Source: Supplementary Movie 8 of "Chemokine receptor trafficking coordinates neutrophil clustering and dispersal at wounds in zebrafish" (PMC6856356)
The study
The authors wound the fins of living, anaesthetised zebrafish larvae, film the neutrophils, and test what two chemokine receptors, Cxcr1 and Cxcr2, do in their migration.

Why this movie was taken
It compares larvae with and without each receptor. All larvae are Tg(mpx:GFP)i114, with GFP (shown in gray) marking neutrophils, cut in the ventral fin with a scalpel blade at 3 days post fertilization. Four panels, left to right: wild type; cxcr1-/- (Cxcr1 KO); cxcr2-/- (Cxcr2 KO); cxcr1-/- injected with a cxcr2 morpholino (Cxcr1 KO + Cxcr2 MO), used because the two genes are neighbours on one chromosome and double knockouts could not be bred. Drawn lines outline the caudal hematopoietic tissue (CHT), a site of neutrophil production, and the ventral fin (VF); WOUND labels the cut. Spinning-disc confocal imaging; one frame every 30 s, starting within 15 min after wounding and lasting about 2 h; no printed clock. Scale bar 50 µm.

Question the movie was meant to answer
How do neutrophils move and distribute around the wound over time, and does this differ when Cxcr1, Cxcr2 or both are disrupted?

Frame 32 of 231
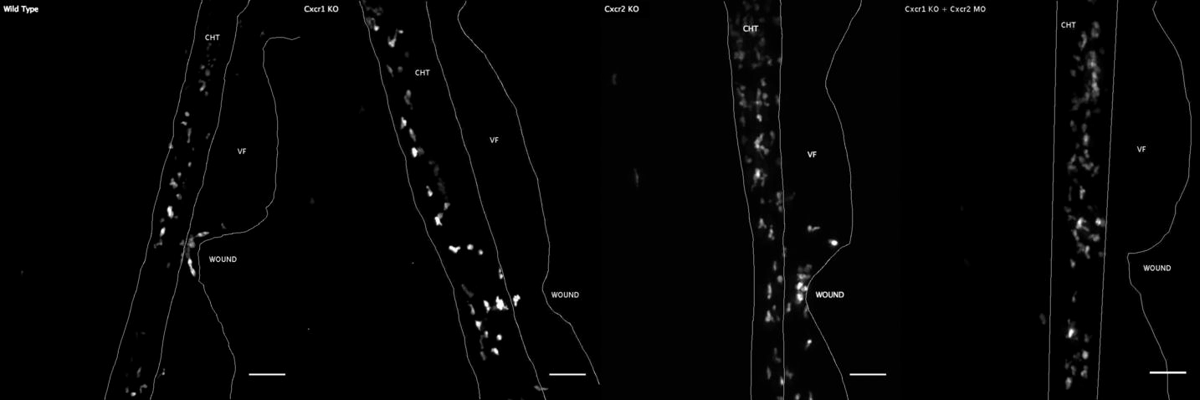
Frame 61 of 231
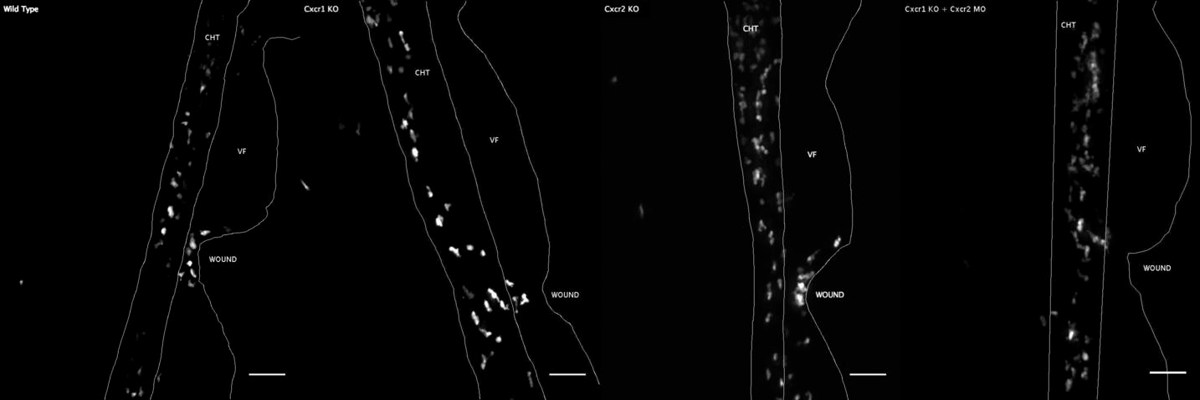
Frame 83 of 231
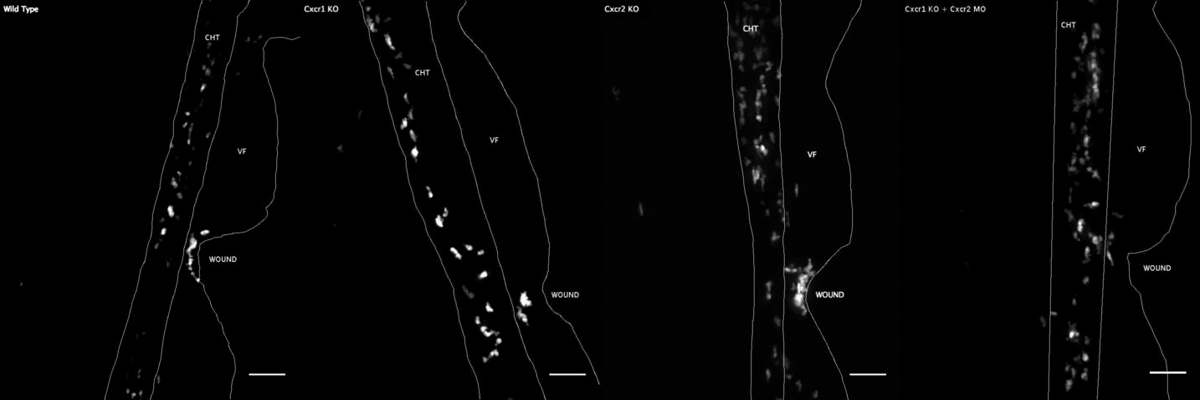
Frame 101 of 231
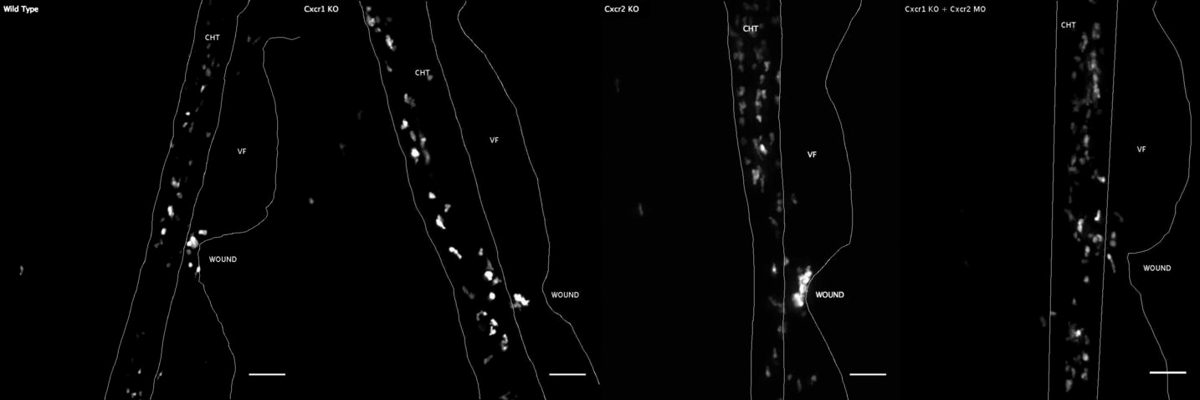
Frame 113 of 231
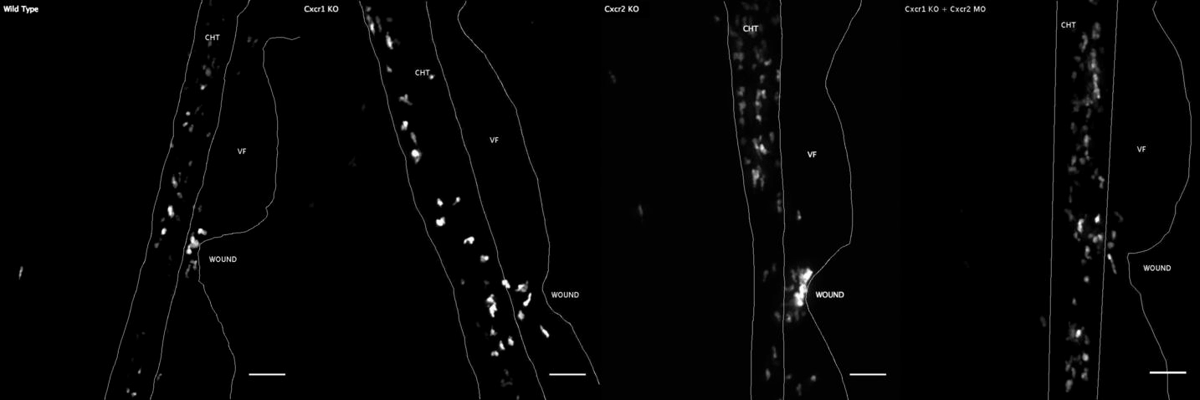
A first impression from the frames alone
Repeated loosening and re-forming of clusters occurs in the two larvae with intact Cxcr2 and is lost in the Cxcr2 knockout. Frames: the wild-type cluster is a tight line near frame 32, separate cells near 61, a line at 83, a knot at 101, and keeps changing. Cxcr1 KO cells are compact at 83, 145 and 165, and open or branched at 86, 113, 158, 170 and 198. The Cxcr2 KO mass, once dense at about frame 99, shows no comparable opening through frame 231. Inference: the cycling may depend on Cxcr2, for instance on ligand-driven repulsion, receptor desensitisation or raised motility, rather than being a defect caused by losing Cxcr1. The notes treat the Cxcr1 cycle and the wild-type reshuffling separately. Confounds: one larva per genotype, a much denser Cxcr2 KO mass, and near-saturated signal that could hide internal rearrangement.

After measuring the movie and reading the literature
Wound neutrophil clumps nearly freeze without Cxcr2
In the one filmed fish lacking the receptor Cxcr2, neutrophils at the wound settled into a nearly motionless clump, while those in the two fish that keep it went on rearranging irregularly; the paper already broadly explains this as lost motility and poor dispersal.

The first reader saw neutrophil clusters loosen and re-form in the wild-type and Cxcr1 KO larvae but not in the Cxcr2 KO larva, and proposed a Cxcr2-dependent cycle.

What is missing comes first. There is one larva per genotype, no other movie of the Cxcr2 KO without rescue, and no way to see inside the saturated mass. The cause is therefore inferred.

What is seen is a clear contrast. Late in the movie the cell mask overlaps itself two minutes later by 0.55 in wild type, 0.33 in Cxcr1 KO and 0.92 in Cxcr2 KO. The Cxcr2 KO mass is large, blurred and partly saturated. Yet at matched GFP area, before it became dense, it was already stiller (0.76 against 0.35 in Cxcr1 KO), and equal blurring keeps the order.

The cycle is not supported. Cluster spread wanders like a random walk in all three panels, although an injected rhythm is detected. Wild type keeps a persistent knot at one corner of the wound, and the Cxcr2 KO mass itself loosens at its rim once, at frames 110-119.

The simplest explanation is lost motility. The paper reports slow cxcr2-/- cells and less reverse traffic in 11 larvae, more neutrophils remaining at 24 h, and a model in which such cells lack motility input once at the wound. My own check in the CHT is mixed: both Cxcr2-disrupted larvae turn over less late, but Cxcr2 KO turned over more than wild type at frames 61-100. Losing Cxcr1 probably adds looseness, since Cxcr1 KO is less stable than wild type throughout.

In Movie 12, at matched scale, all three panels with Cxcr2 restored rearrange (second-half overlap 0.36-0.61). My first version of this comparison exaggerated the effect and was redone. The internalising chimera rearranges like the wild-type rescue, though the paper says it does not restore dispersal. That hints that rearranging and leaving differ, in single larvae. In Movie 13 a Cxcr1-WT rescue cluster with native Cxcr2 is fairly stable (0.55-0.74), so Cxcr2 alone does not guarantee reshuffling.

The paper describes the difference as reduced dispersal, citing this movie, and plots no cluster turnover in the figures I opened. Clusters that dissolve and re-form are already reported in wild-type zebrafish wounds (PMC8298094). This is a modest extension of known results. The deciding test is sparse photoconversion inside clusters of equal cell number across many larvae.

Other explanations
1. Density, blur or saturation make the mass look still (15%). For: blurrier panel, up to a third of the mask near saturation. Against: the difference precedes the dense mass and survives area matching and equal blurring. Core movement untested.

2. Variation between larvae (15%). For: one larva per genotype; in wild-type tail wounds 50% of 14 larvae show persistent swarms, 14% transient, 36% none (PMC8298094); mean cluster size in cxcr2-/- does not differ from WT (11 and 12 larvae). Against: population speed, reverse traffic and 24 h counts agree with the larva shown.

3. A Cxcr2-driven cycle through repulsion or desensitisation (5%). For: HEK293T data show Cxcr2 can be re-stimulated and the paper infers intermittent signalling. Against: no periodicity in the two Cxcr2-intact panels, where the test is sensitive. Receptor state was not seen here.

4. Losing Cxcr1 adds looseness (can act together with the main explanation). For: Cxcr1 KO is less stable than WT in 5 of 5 time windows, and putting Cxcr1-WT back gives a more stable cluster, matching restored cluster size (8 against 17 larvae). Against: Cxcr1-ala and Cxcr1-chim rescues still rearrange (0.19-0.46 and 0.20-0.51); single larvae.

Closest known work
Nearest: PMC6856356 (source, opened). Same: Cxcr2 loss means slower cells, less leaving, later resolution, with a lost-motility model. Differs: no cluster turnover over time.

PMC8298094 (opened by passages). Same: wild-type zebrafish wounds with transient clusters, 'cluster dissipation and re-formation', in 14% of 14 larvae, and persistent ones in 50%. Differs: tail fin, up to 6 h; no Cxcr2 result in the passages returned.

PMC7372224 (opened by search words only): neutrophil swarming, connexins and LTB4; my words hit only its reference list.

PMC6684839 (abstract opening only): CXCL12/CXCR4 retention at inflammatory sites.

The source's ref. 11 (photoconversion in cxcr1 and cxcr2 mutants) was not found by my searches; known only through the source text.

Left as new: a time-resolved measure of cluster stillness in one Cxcr2 KO larva.

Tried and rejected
Regular cycling: not found, with a positive control. Duplicated frames: none. Density, blur and saturation as full explanations: not supported. Double-disrupted panel as control: wound-side overlap 0.73 late, but only about 49 px of cells, too few.
My first Movie 12/13 comparison took the brightest 200 or 400 pixels; in panels with many cells this exaggerates turnover (Cxcr2-WT rescue 0.21-0.29). Redone with masks covering the cells (0.42-0.56); the contrast with Cxcr2 KO remains but is smaller. The a check blur test also uses the brightest 200 pixels.
Movie 10 viewed but not scored, its panels start at different times. Movie 9 opened, not scored; Movie 13 is its zoomed-out version.

